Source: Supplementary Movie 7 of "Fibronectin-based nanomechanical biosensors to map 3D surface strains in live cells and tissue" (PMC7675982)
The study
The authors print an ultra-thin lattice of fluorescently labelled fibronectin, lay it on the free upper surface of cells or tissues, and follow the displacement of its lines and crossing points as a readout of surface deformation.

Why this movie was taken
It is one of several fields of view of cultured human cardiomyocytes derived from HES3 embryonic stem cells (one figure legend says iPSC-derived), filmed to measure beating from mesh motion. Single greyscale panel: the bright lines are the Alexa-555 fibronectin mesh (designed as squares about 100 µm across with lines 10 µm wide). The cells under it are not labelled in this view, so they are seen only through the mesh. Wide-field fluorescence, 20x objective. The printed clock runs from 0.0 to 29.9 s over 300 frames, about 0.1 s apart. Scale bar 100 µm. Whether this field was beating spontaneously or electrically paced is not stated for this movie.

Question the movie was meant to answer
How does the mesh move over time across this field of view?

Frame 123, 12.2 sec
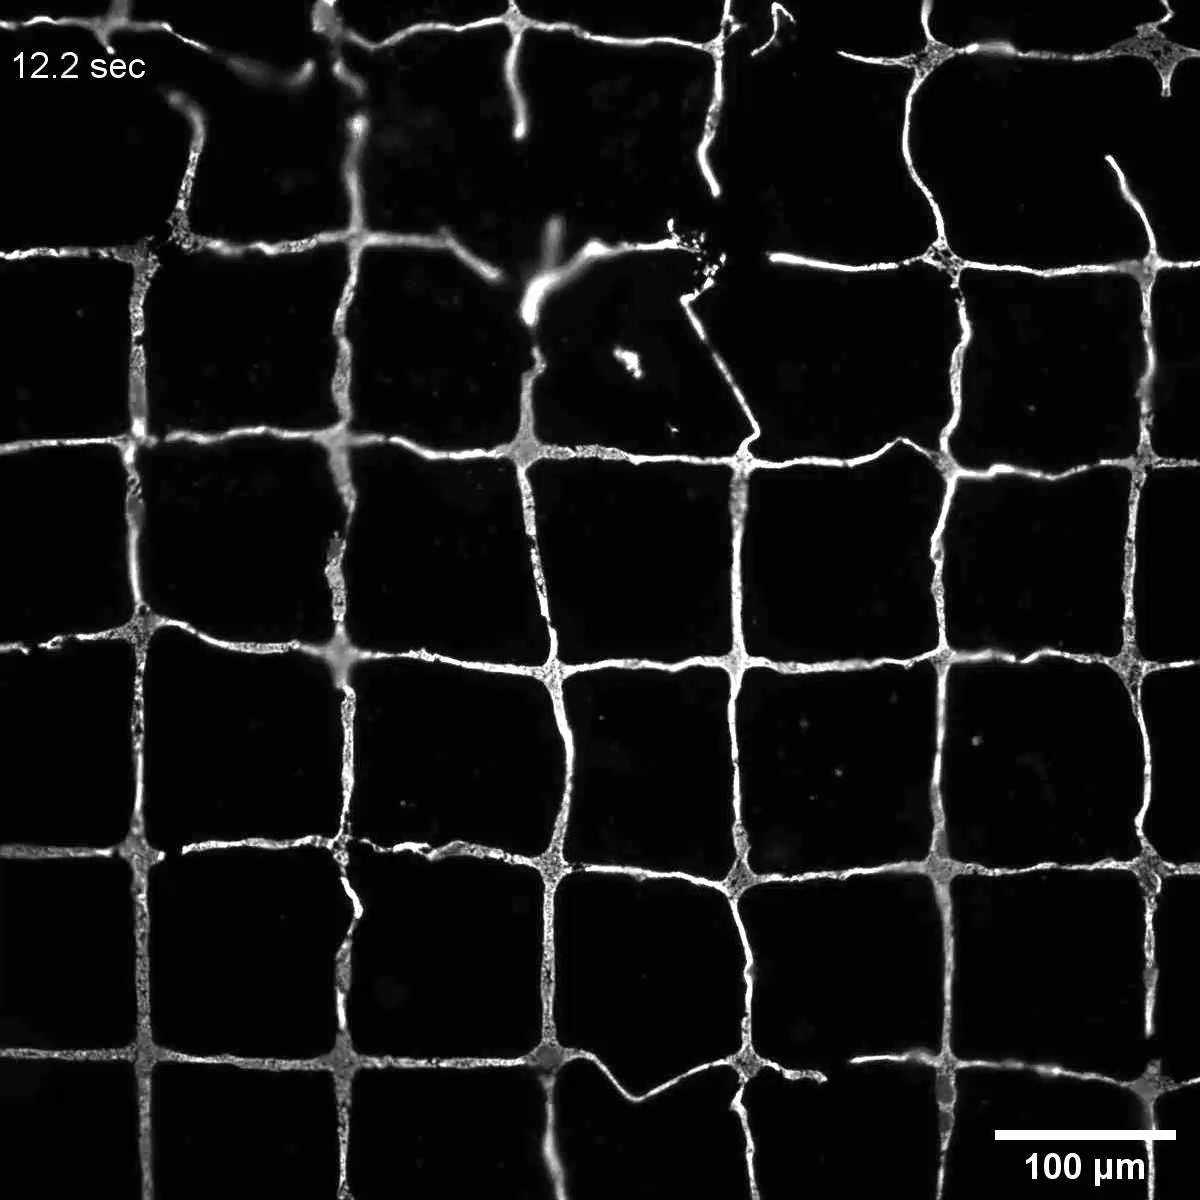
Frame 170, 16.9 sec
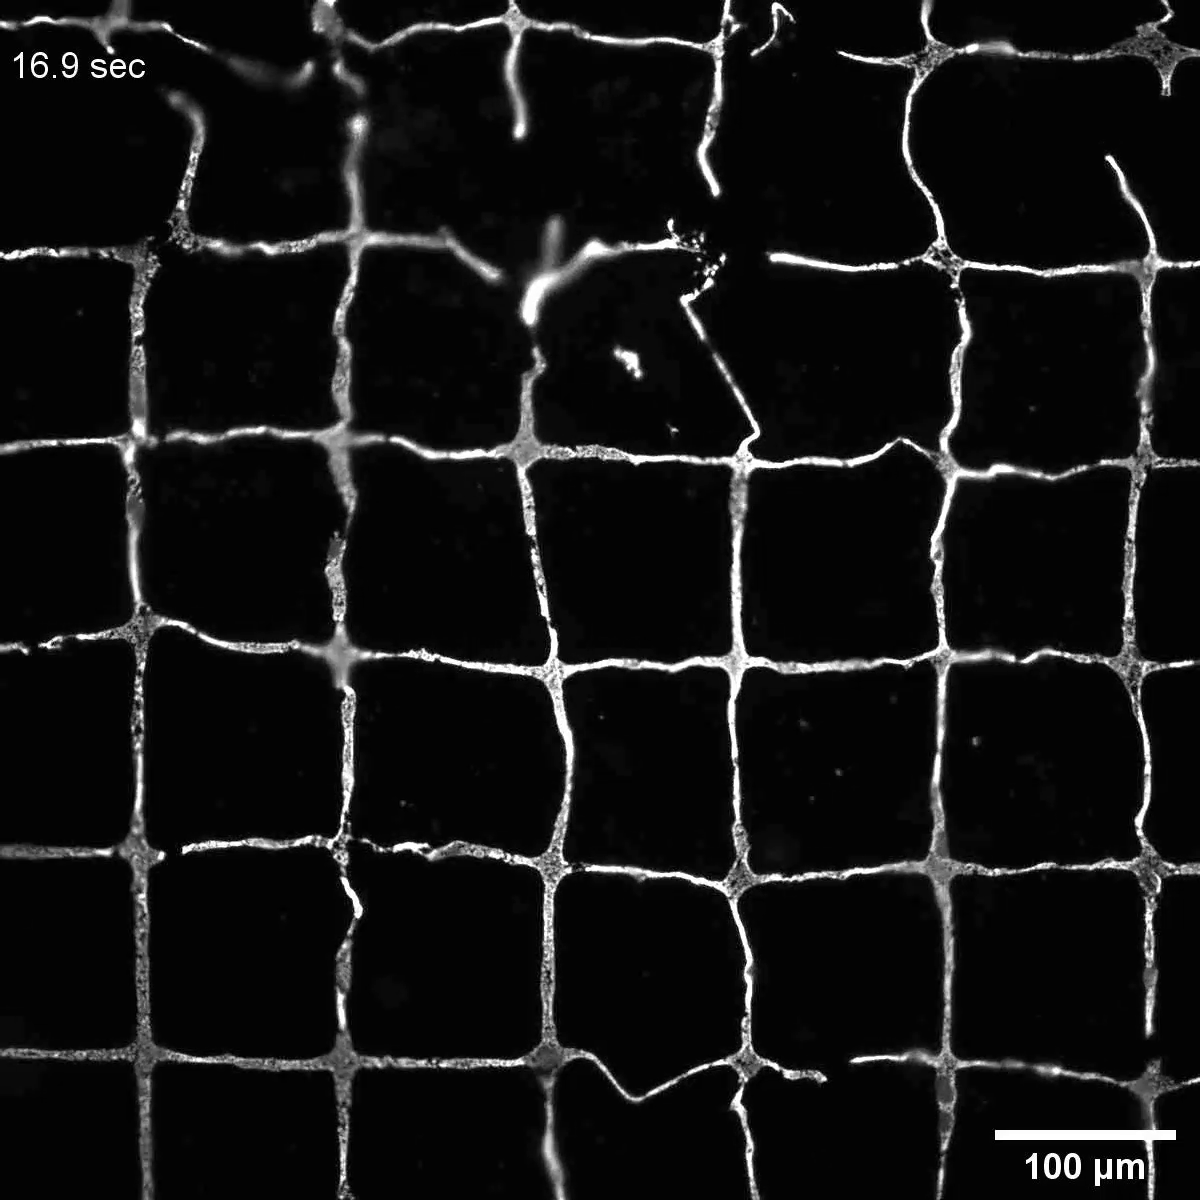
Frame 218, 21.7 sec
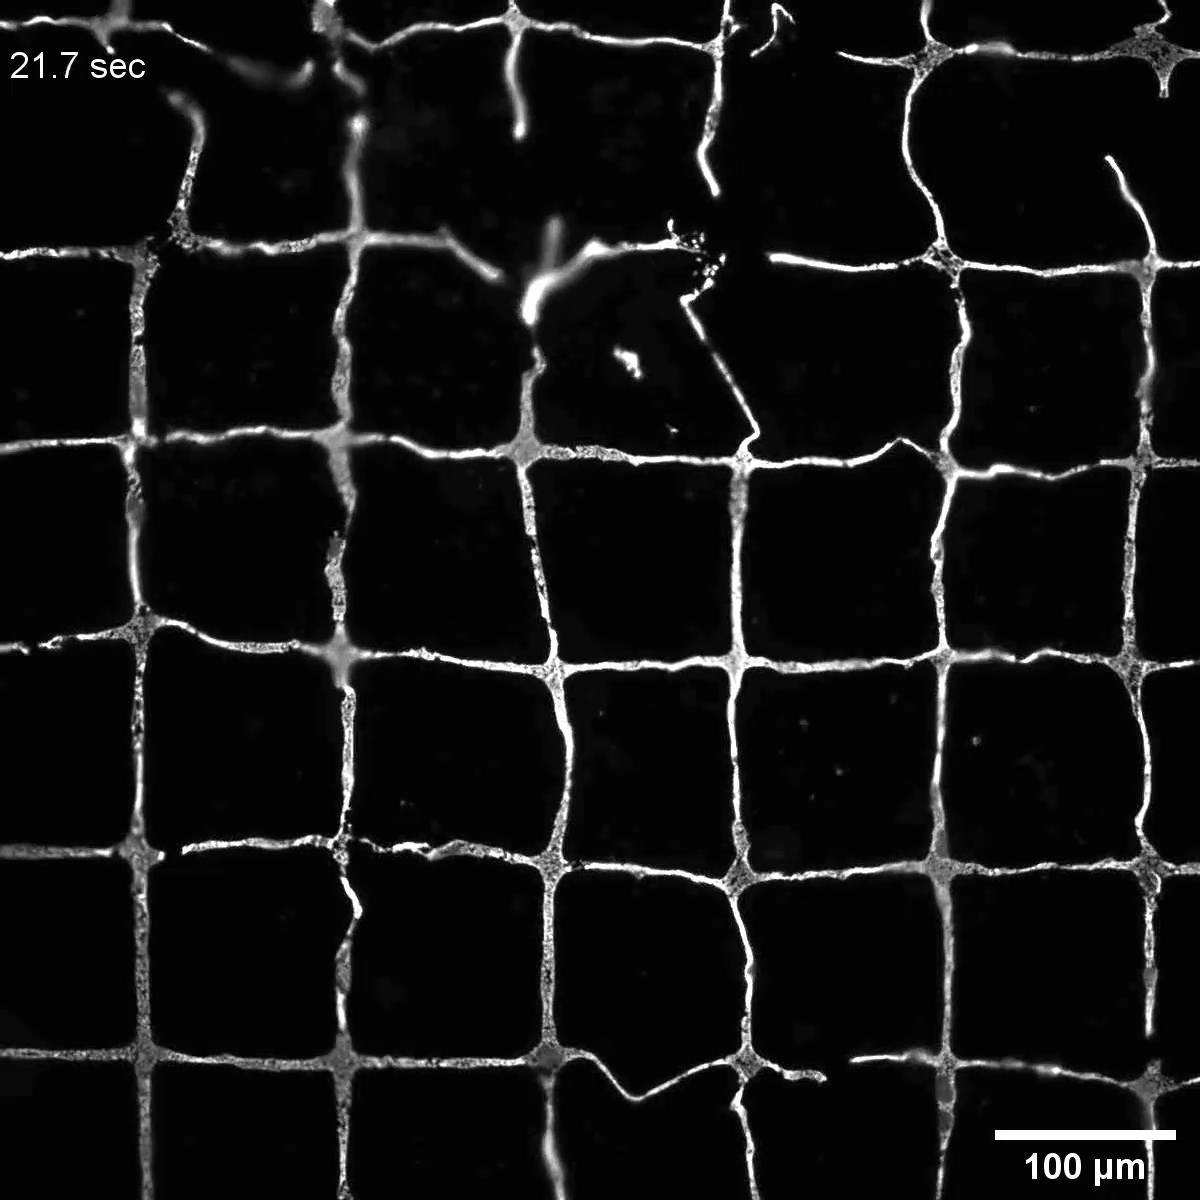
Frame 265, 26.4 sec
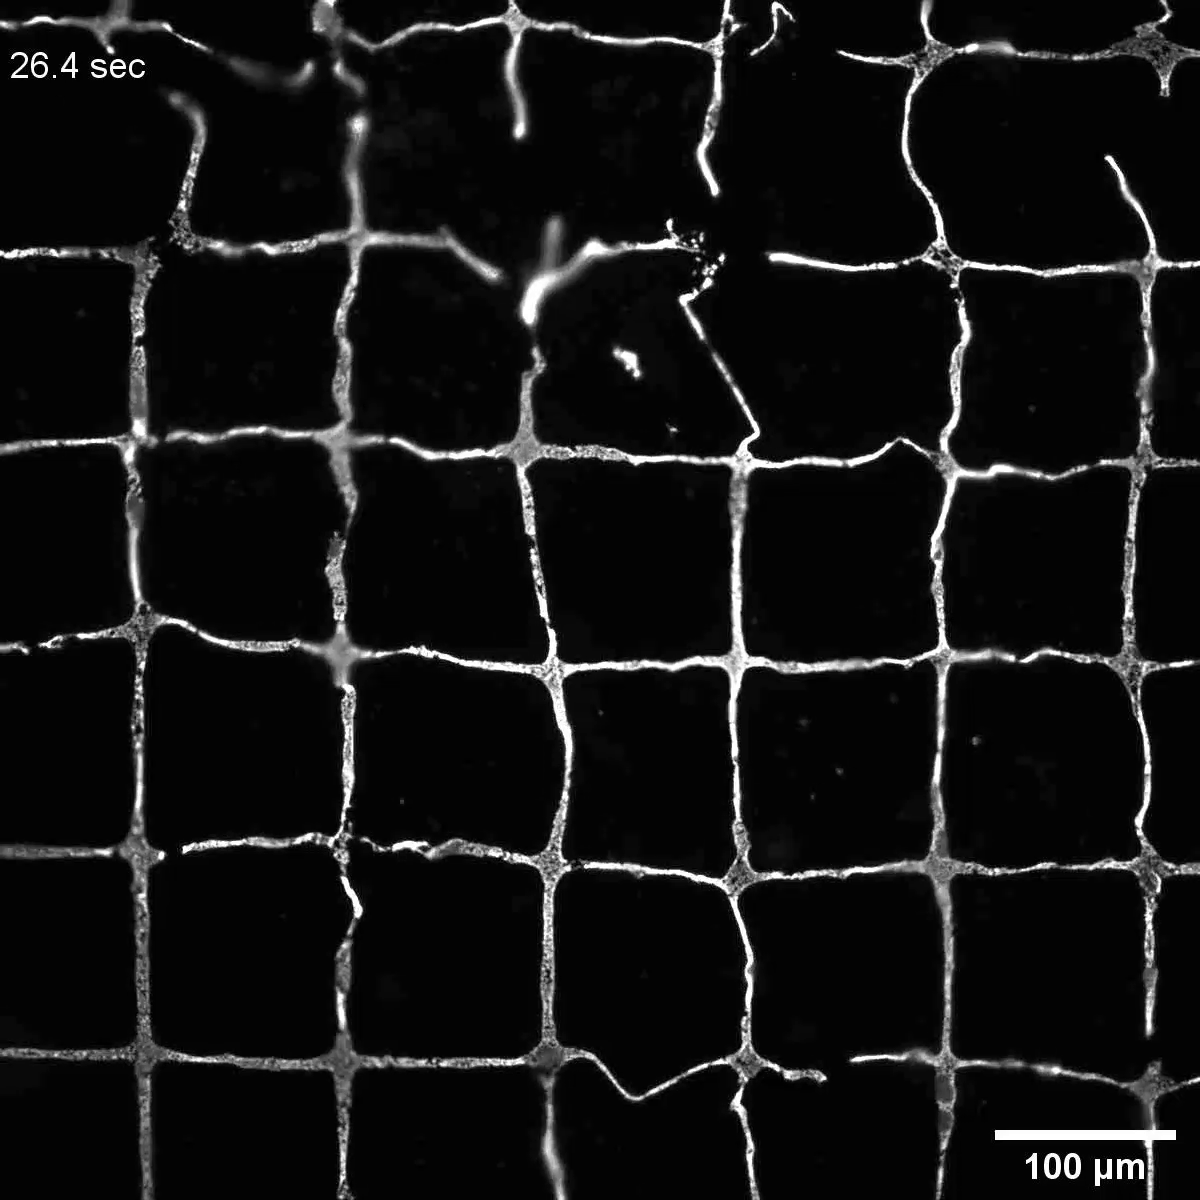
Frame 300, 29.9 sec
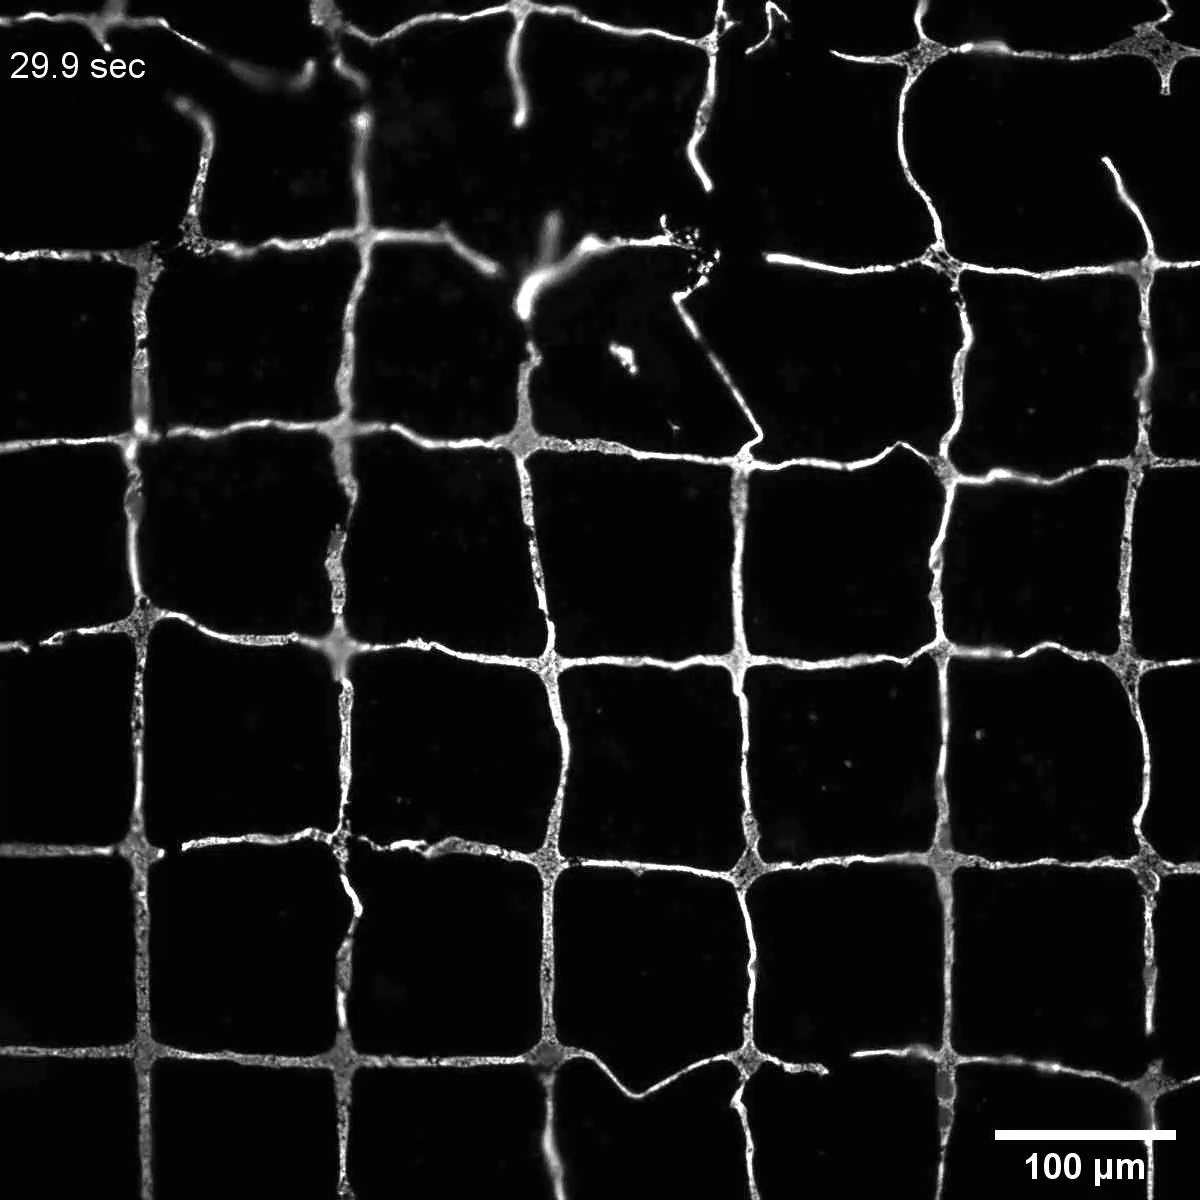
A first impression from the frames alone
Each short tear-group interval is one that lacks a mid-cycle central contraction. Pairing the event times in the notes after 20.5 s shows a rule the notes do not state. The three short tear intervals (20.5-21.85, 25.1-26.5 and 28.1-29.5 s, about 1.35-1.4 s) contain no mid-cycle central contraction; the only central event between beats comes late, just before the early tear beat. The three long intervals (21.85-23.5, 23.5-25.1 and 26.5-28.1 s, about 1.6 s) each contain a mid-cycle central contraction (near 22.4, 24.4 and 27.4 s). The 28.1 s beat, which the notes call an exception, fits: the central impulse came too early at 27.4 s and the tear group then beat at its usual long interval. In the kymograph a narrow stripe of central contraction lies just before the early beats, near frames 217, 264 and 294. The inference is that the tear group has its own period of about 1.55-1.6 s and is advanced when a central impulse arrives late enough. A common hidden driver could give the same order. Six intervals are few.

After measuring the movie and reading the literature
Late neighbour beats make heart-cell sheet beat early
In one 30-second film of cultured human heart cells, all three early beats of a slow-beating area came 0.13-0.25 s after a late contraction of a faster neighbouring patch, while none of the patch's 16 mid-cycle contractions was followed by an early beat.

The mesh in Region 3 lies over two territories. Much of the upper and side field moves as one slow group with the torn area; a central-lower patch also contracts between those beats. I tracked the mesh in tiles, separated the two motions and timed each onset to a fraction of a frame.

For 20 s the field is locked. The slow group beats every 1.50-1.61 s; the patch follows in 14 of 14 locked beats, by about 0.1 s, and contracts again 0.82-0.87 s after the slow beat. Then the lock slips. The last six intervals are 1.35, 1.61, 1.63, 1.39, 1.58 and 1.46 s. The reader's pairing is right: the three short ones lack a mid-cycle patch contraction and have a late one, 1.10, 1.23 and 1.33 s after the slow beat. They are the three shortest of 19 intervals (p = 0.001, post hoc; 0.05 within the six). The third is only mildly short and also holds a patch event at 0.3 s.

A simpler statement is about recovery. None of 16 mid-cycle patch events, up to 0.98 s after a slow beat, was followed by an early beat; 3 of 3 from 1.10 s on were, and the lag fell from 0.25 to 0.13 s as recovery lengthened. In those three the patch leads. All three beats ending long intervals lack a leading patch event, so the slow group does not simply follow the patch. Movement order inside the slow group changes clearly in two of three early beats but not as a clear spread from the patch.

Region 2 fails the literal rule: its short intervals do contain mid-cycle events. It does share the recovery effect: the three shortest recoveries have the three longest lags at all 12 threshold pairs, but one of these exceeds the rest by only 0.01 s, and the overall rank correlation is borderline. Movie 4 has one rhythm.

What is seen is order and timing of contraction. What causes it is untested: there is no voltage, calcium or pacing of this field, and no interval without a patch event, so the slow group's own period is inferred. Two pacemaking territories with phase resetting and recovery-dependent conduction fit best; a hidden driver or mechanical triggering is not excluded.

The source paper reports frequencies meeting at sharp borders and cites this movie, but its maps and traces that I saw (Fig. 4, Supplementary Figs. 6 and 7) carry no event order between territories. A late-cycle switch is established in stem-cell cardiomyocyte spheroids (PMC12900431). This is a small new case of known behaviour: three beats in one film.

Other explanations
1. Hidden common driver reaching central first and the tear group later (about 17%). For: timing alone cannot exclude it, and the spread inside the tear group is not radial from the patch. Against: it must give two opposite orders, unanswered central events (16 of 16 mid-cycle), and lags that shorten with recovery. Untestable without a wider field.

2. Mechanical triggering by the late central contraction (about 10%). For: tissue and mesh are continuous; lags of 0.13-0.25 s are long for electrical spread over a few hundred micrometres (inference). Against: 16 mid-cycle central contractions trigger nothing, though refractoriness would explain that equally. Not separable here.

3. Pure 2:1 block with central driving every tear beat (about 4% for Region 3). For: it fits Region 2. Against: central follows in 14 of 14 locked beats and is absent at 281.

4. Coincidence or motion leakage between groups (about 4%). For: three events, rule found after looking. Against: 3 shortest of 19; order stable in single tiles and across thresholds.

5. External pacing: not stated for this movie. 2 Hz pacing gave a uniform field in Supplementary Fig. 6c, so two rhythms speak against it by inference.

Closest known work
Nearest: PMC12900431 (opened), phase resetting of hiPSC-CM spheroids. Early stimuli have negligible effect or lengthen the cycle; stimuli after a discontinuity (phase 0.38-0.71 across six spheroids) shorten it; its parasystole model adds conduction delay and refractory block. Same: a late-cycle switch (here between phase 0.62 of its own cycle and about 0.70 of a 15.6-frame cycle). Differs: applied light stimuli and voltage dye on spheroids; here two spontaneous territories in one sheet, read from surface motion. What is left as new: a spontaneous instance with reversal of order, and longer lag at shorter recovery, in three beats.

PMC3123623 (opened): cardiomyocytes linked by fibroblasts show added delay (11 ms with two fibroblasts) and intermittent loss and recovery of synchrony. Same: weakly linked sites that slip. Differs: delays over ten times shorter, single-cell networks, no phase dependence in the passages read.

Abstract only: PMC8178324 (interval synchronisation in clusters); PMC7368005 (nodal-like hESC-CMs beat faster than working-type cells); PMC5797104 (mechanical entrainment theory).

Ten searches gave no motion-based case of this interaction; the search covers open titles and abstracts only.

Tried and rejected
- Smooth dependence in the locked phase: later mid-cycle central events go with longer tear intervals (rho 0.80, p 0.001, n 13; first differences rho 0.61, p 0.036). Not used: shared onset error and common drift in rate bias it upward.
- First activation-order test: negative correlations in early beats came with one bad edge tile (row 0, column 11) and some long beats looked altered too; it was redone without that tile at nine cut-offs, with and without central subtraction.
- Order change in all three early beats: rejected; the left-tile shift at 219.2 vanishes after central subtraction (-0.19 to 0.02), although its distance correlation is then the strongest (rho -0.58).
- Radial spread from the central patch: not supported in the two altered beats.
- Literal rule in Region 2: fails.
- Doubt that the weak central amplitude created the 1-frame locked lag: tested with amplitude-normalised onsets; lag remains positive in 14 of 14 but shrinks to 0.74-0.90 on average in single tiles.

